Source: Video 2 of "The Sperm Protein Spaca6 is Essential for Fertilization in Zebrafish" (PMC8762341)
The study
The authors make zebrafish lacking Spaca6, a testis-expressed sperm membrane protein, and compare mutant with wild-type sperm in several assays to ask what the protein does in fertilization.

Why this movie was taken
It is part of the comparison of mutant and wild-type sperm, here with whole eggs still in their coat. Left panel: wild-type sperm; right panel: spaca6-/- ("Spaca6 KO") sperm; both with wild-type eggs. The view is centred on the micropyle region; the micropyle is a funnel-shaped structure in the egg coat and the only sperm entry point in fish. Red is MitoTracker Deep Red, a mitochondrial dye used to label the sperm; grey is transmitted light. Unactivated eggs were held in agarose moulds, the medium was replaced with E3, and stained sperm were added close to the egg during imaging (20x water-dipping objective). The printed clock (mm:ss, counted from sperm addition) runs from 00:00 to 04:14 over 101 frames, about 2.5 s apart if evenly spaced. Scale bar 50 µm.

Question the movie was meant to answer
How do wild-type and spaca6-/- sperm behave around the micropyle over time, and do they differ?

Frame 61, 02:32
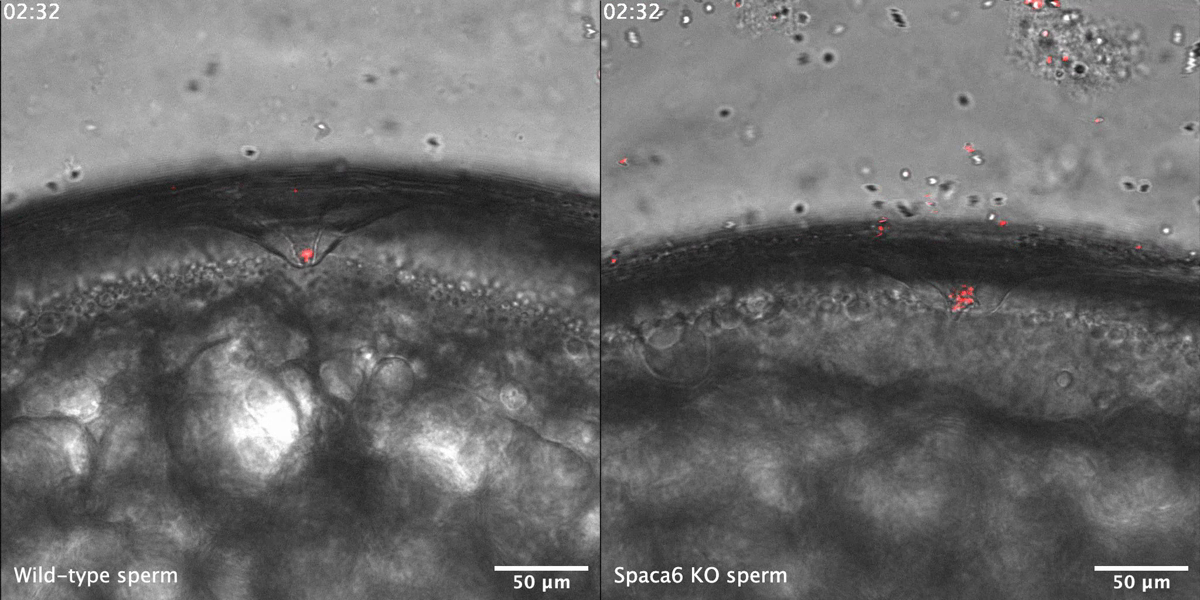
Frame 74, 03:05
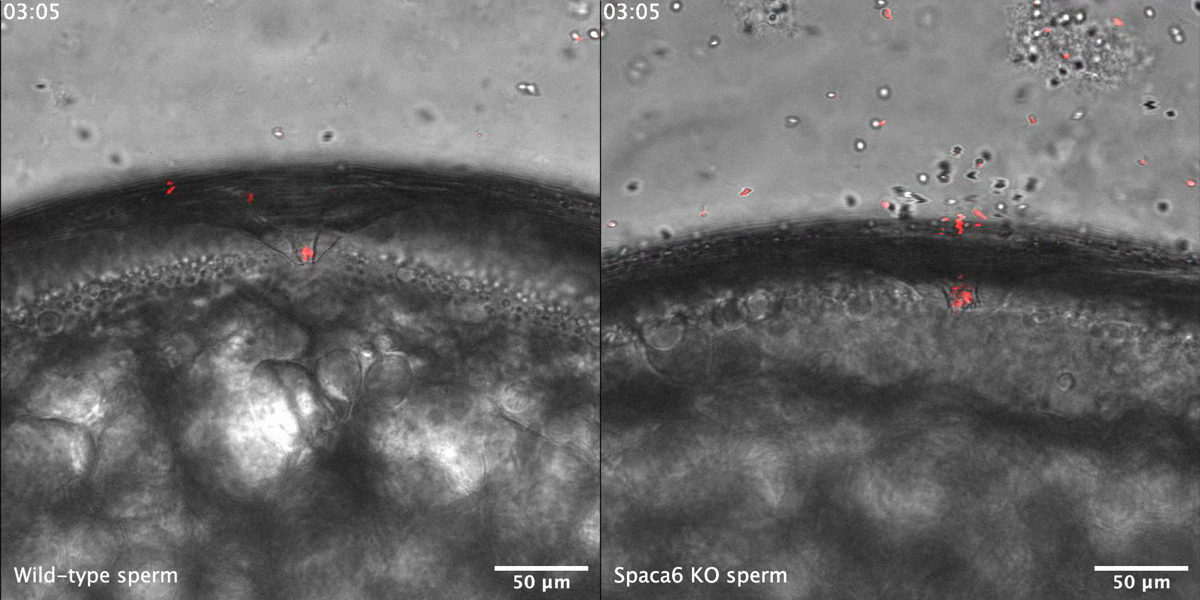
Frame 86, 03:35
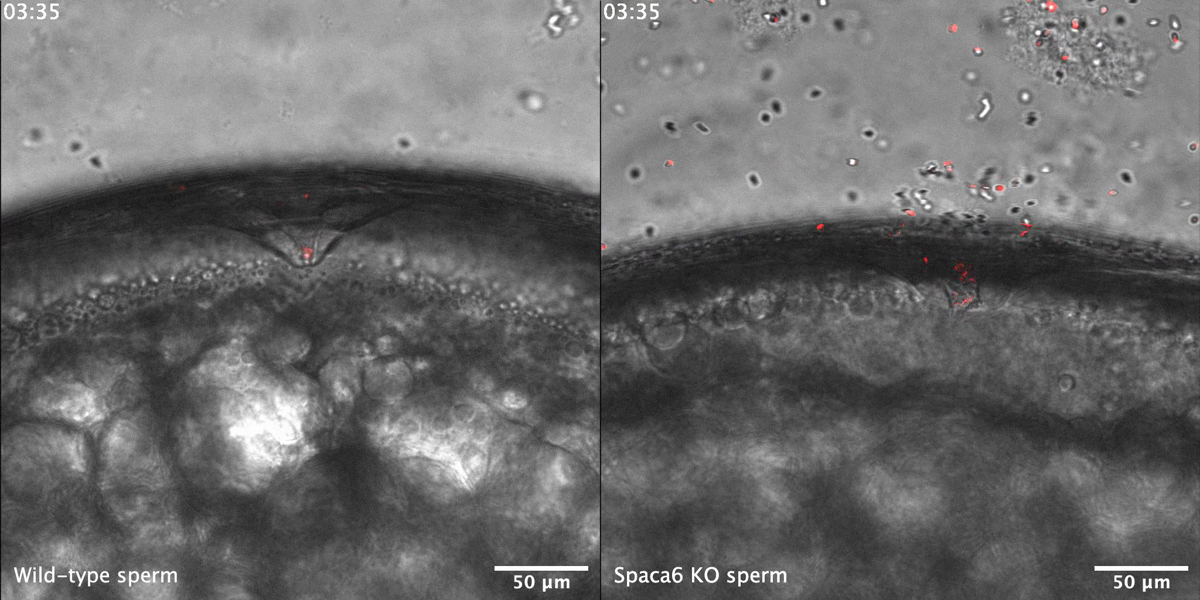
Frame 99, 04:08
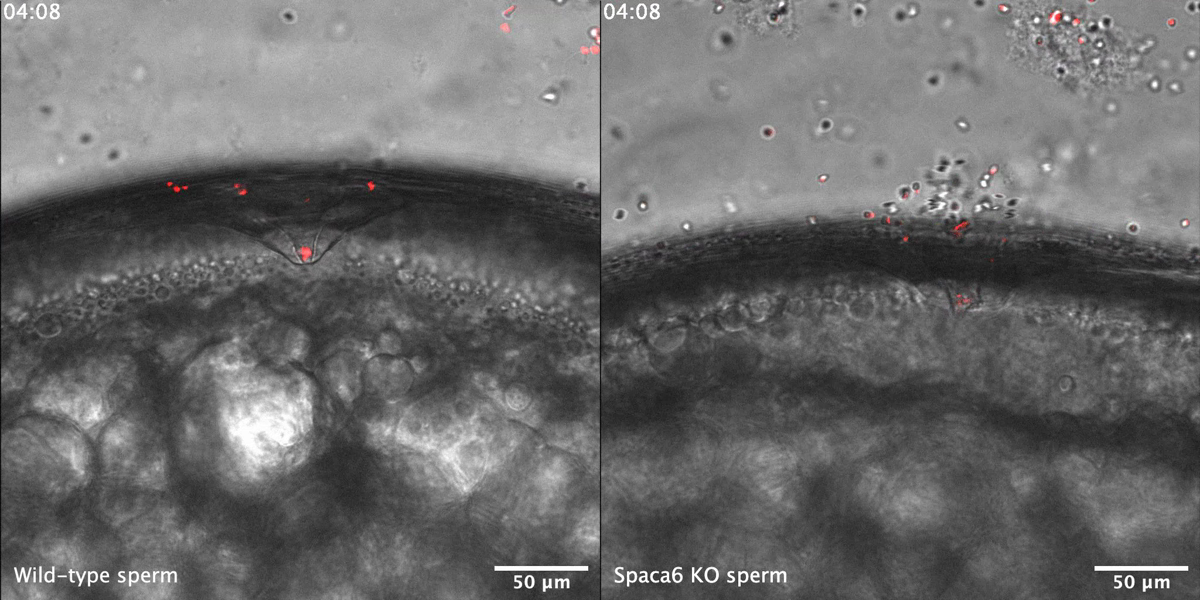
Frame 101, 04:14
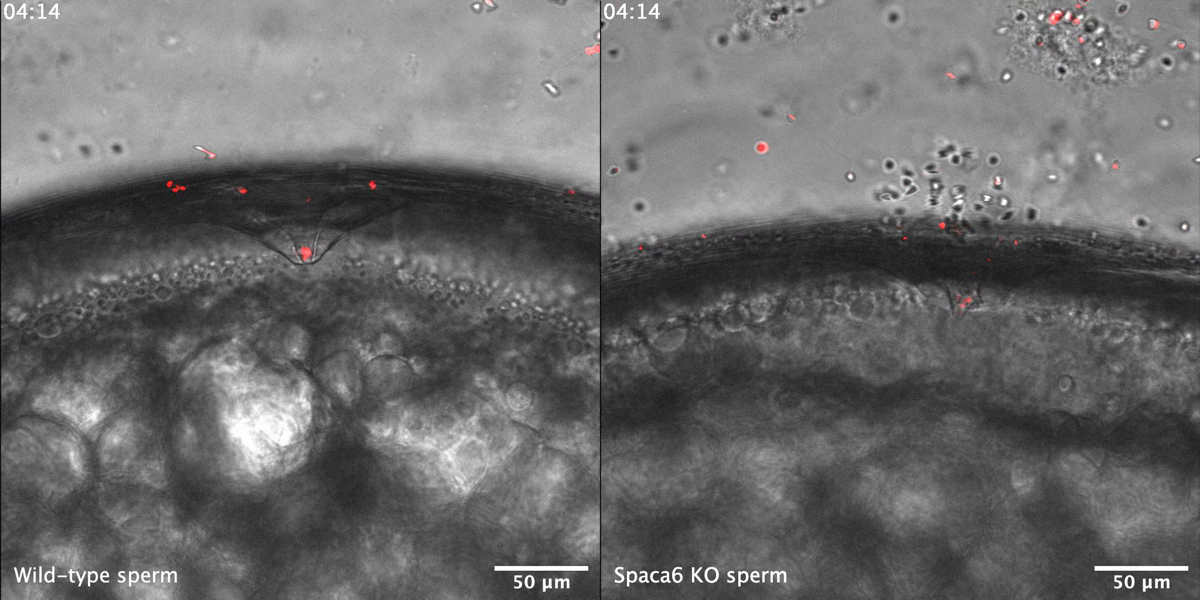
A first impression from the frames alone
Many Spaca6-deficient sperm leave the micropyle together, from egg surface to outer mouth, within seconds. Seen: the MitoTracker pack at the egg surface thins. At 03:35 a loose cloud of label lies within the coat above it, and by about 03:38-03:43 a dense clump sits at the outer mouth with only a small group left below. The wild-type cluster never does this. Inference: many cells moving together suggests a shared push, such as fluid released as the egg surface and coat part, or release of sperm that had not attached to the membrane. Fish eggs are known to discharge cortical material after activation, and outflow through the micropyle could clear surplus sperm. If so, the genotype difference could show loosely held mutant sperm being flushed out while wild-type sperm resist. Dose, crowding and egg-to-egg variation are not controlled.

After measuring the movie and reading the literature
Mutant sperm leave the egg's entrance in a group
In one wild-type zebrafish egg, about two thirds of the labelled mutant sperm then packed in the egg's only entry funnel rose about 30 micrometres and left together within about eight seconds; this happened once, and neither the cause nor the role of the mutation was tested.

Fish sperm reach the egg through one funnel in the coat, the micropyle. The paper asks whether sperm lacking the membrane protein Spaca6 can reach it and stay. The flagged event is that many mutant sperm left together. It is real, but it was seen once: in 1 of 1 mutant-sperm eggs and 0 of 1 wild-type-sperm eggs. Flow, egg activation and genotype could not be tested, and the other two movies have no micropyle.

What is seen. Mutant sperm packed the funnel base, peaking around frames 59-71, and had fallen by about half by frame 79. Between frames 84 and 87 about two thirds of the remaining label lifted, crossed the middle of the coat as a cloud, and appeared at the mouth, a rise of about 30 µm. The mid-coat cloud is the key evidence: 106 px in frame 86 against 36 or less outside frames 86-87. It held at every threshold, and boxes beside the funnel were empty. The egg did not shift and focus was steady. Two signs alone would mislead: a mouth clump at frame 74 came without base loss, and the base dipped and recovered at frames 37-40. A nearly equal loss at frames 77-79 had no such cloud, so departure was partly gradual.

What is inferred. Mutant sperm do not bind the egg membrane, so they are free to leave. What moved them is unknown. The compact rise suggests a push, but the measurements do not support one: the egg surface moved less than 0.3 px, the crowd outside did not move outward, the base partly refilled, and the exit speed, 3-7 µm/s, is ordinary for free mutant sperm of that age. Sperm leaving nearly together from a loosening pack is at least as likely. Dose was not matched: free sperm were about 1.2-1.7 times denser in the mutant panel, and its pack was over twice as large. The wild-type cluster stayed nearly frozen apart from focus losses.

What is known. The paper says mutant sperm "drifted away after a few minutes"; Figure 4A shows the pack before and after, at 180 and 270 s, skipping the exit. The Discussion adds nothing on it. The nearest other report describes dcst2 mutant sperm detaching and drifting away, and expulsion of excess sperm is described for fish eggs. What remains new is the timing of one event: part of the departure was a sudden group exit. Tracer beads, faster volumes and matched doses over many eggs would show whether it recurs and what drives it.

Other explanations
1. Sperm swimming or drifting out at nearly the same time as a crowded pack loosens, no outward push: about 40%, slightly ahead of flow. For: exit speed fits free mutant sperm (nearest-neighbour steps, including any drift); sperm had been leaving since about frame 77; single spots cross mid-coat in other frames; no visible motion of egg, coat or outside crowd. Against: the exit was compact and one-directional, and the upper-base share rose to 0.55 just before it. Individual paths cannot be followed.
2. Sperm stuck to each other, clump floating free: about 15%. For: compact cloud. Against: texture changes from frame to frame; mutant sperm mostly separate in Video3.
3. Pack left focus while others arrived at the mouth: about 10%. For: frame 74 clump had an outside origin, and the mouth is crowded. Against: intermediate cloud in frame 86, present at every threshold and absent beside the funnel, similar area (145 then 155 px), steady focus. Partial mixing is likely.
4. Egg, dose or fertilization state rather than genotype explains why only this egg shows an exit: not excluded, not weighted with the others. Late free-sperm density was 3.5-3.9 per 10,000 px in the mutant panel against 2.3-3.0 in two wild-type boxes, so dose was about 1.2-1.7 times higher. The wild-type egg may also be fertilized.

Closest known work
Nearest: PMC8989947 (opened by passage). Zebrafish dcst2 mutant sperm enter the micropyle, then "most of the entering mutant sperm subsequently detached and drifted away", while wild-type sperm stay. Same behaviour in a linked mutant. Left as new here: one sudden group exit, about 30 µm in about 8 s. Its Movie S4 could not be viewed and may show the same.
PMC13079451 (opened by passage): teleost cortical alveoli prevent polyspermy chiefly by damping sperm motility and expelling excess sperm from the micropyle after fertilization (cites Yamamoto 1952 and Murata 2005, not opened). Same kind of clearance; here the sperm presumably did not fertilize and no discharge is seen.
PMC8762341 (source, opened): drifting away reported, its kinetics not.
PMC12530800 (opened by passage): mouse sperm cross the zebrafish micropyle and accumulate inside; no group exit in passages read.
PMC7017342 (opened by passage): micropyle as background only.
PMC6334976, PMC8488580, PMC10267171: search openings only, not opened. Older fish fertilization literature is largely outside the searchable collection.

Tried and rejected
Focus or stage jump in frames 84-90: not found. Repeated frames: none. Threshold choice: event holds at 15-60. Neighbouring-column and wild-type controls: 0 px. Mouth clump alone or base drop alone as evidence: rejected (frames 74 and 37-40). Coat or egg-surface motion at exit: none found to 0.3 px at the surface line; the inner-coat edge detector was noisy (288-303) and not used; the outer edge read 209 at frame 89 and 219 at 87 because of sperm over it. Outward shift of the outside crowd: none. Speed as evidence of a push: rejected after measuring Video1. Correction to my first version: the 84-86 and 85-87 base drops are the largest, with 77-79 third, and free-sperm density is higher in the mutant panel rather than comparable.

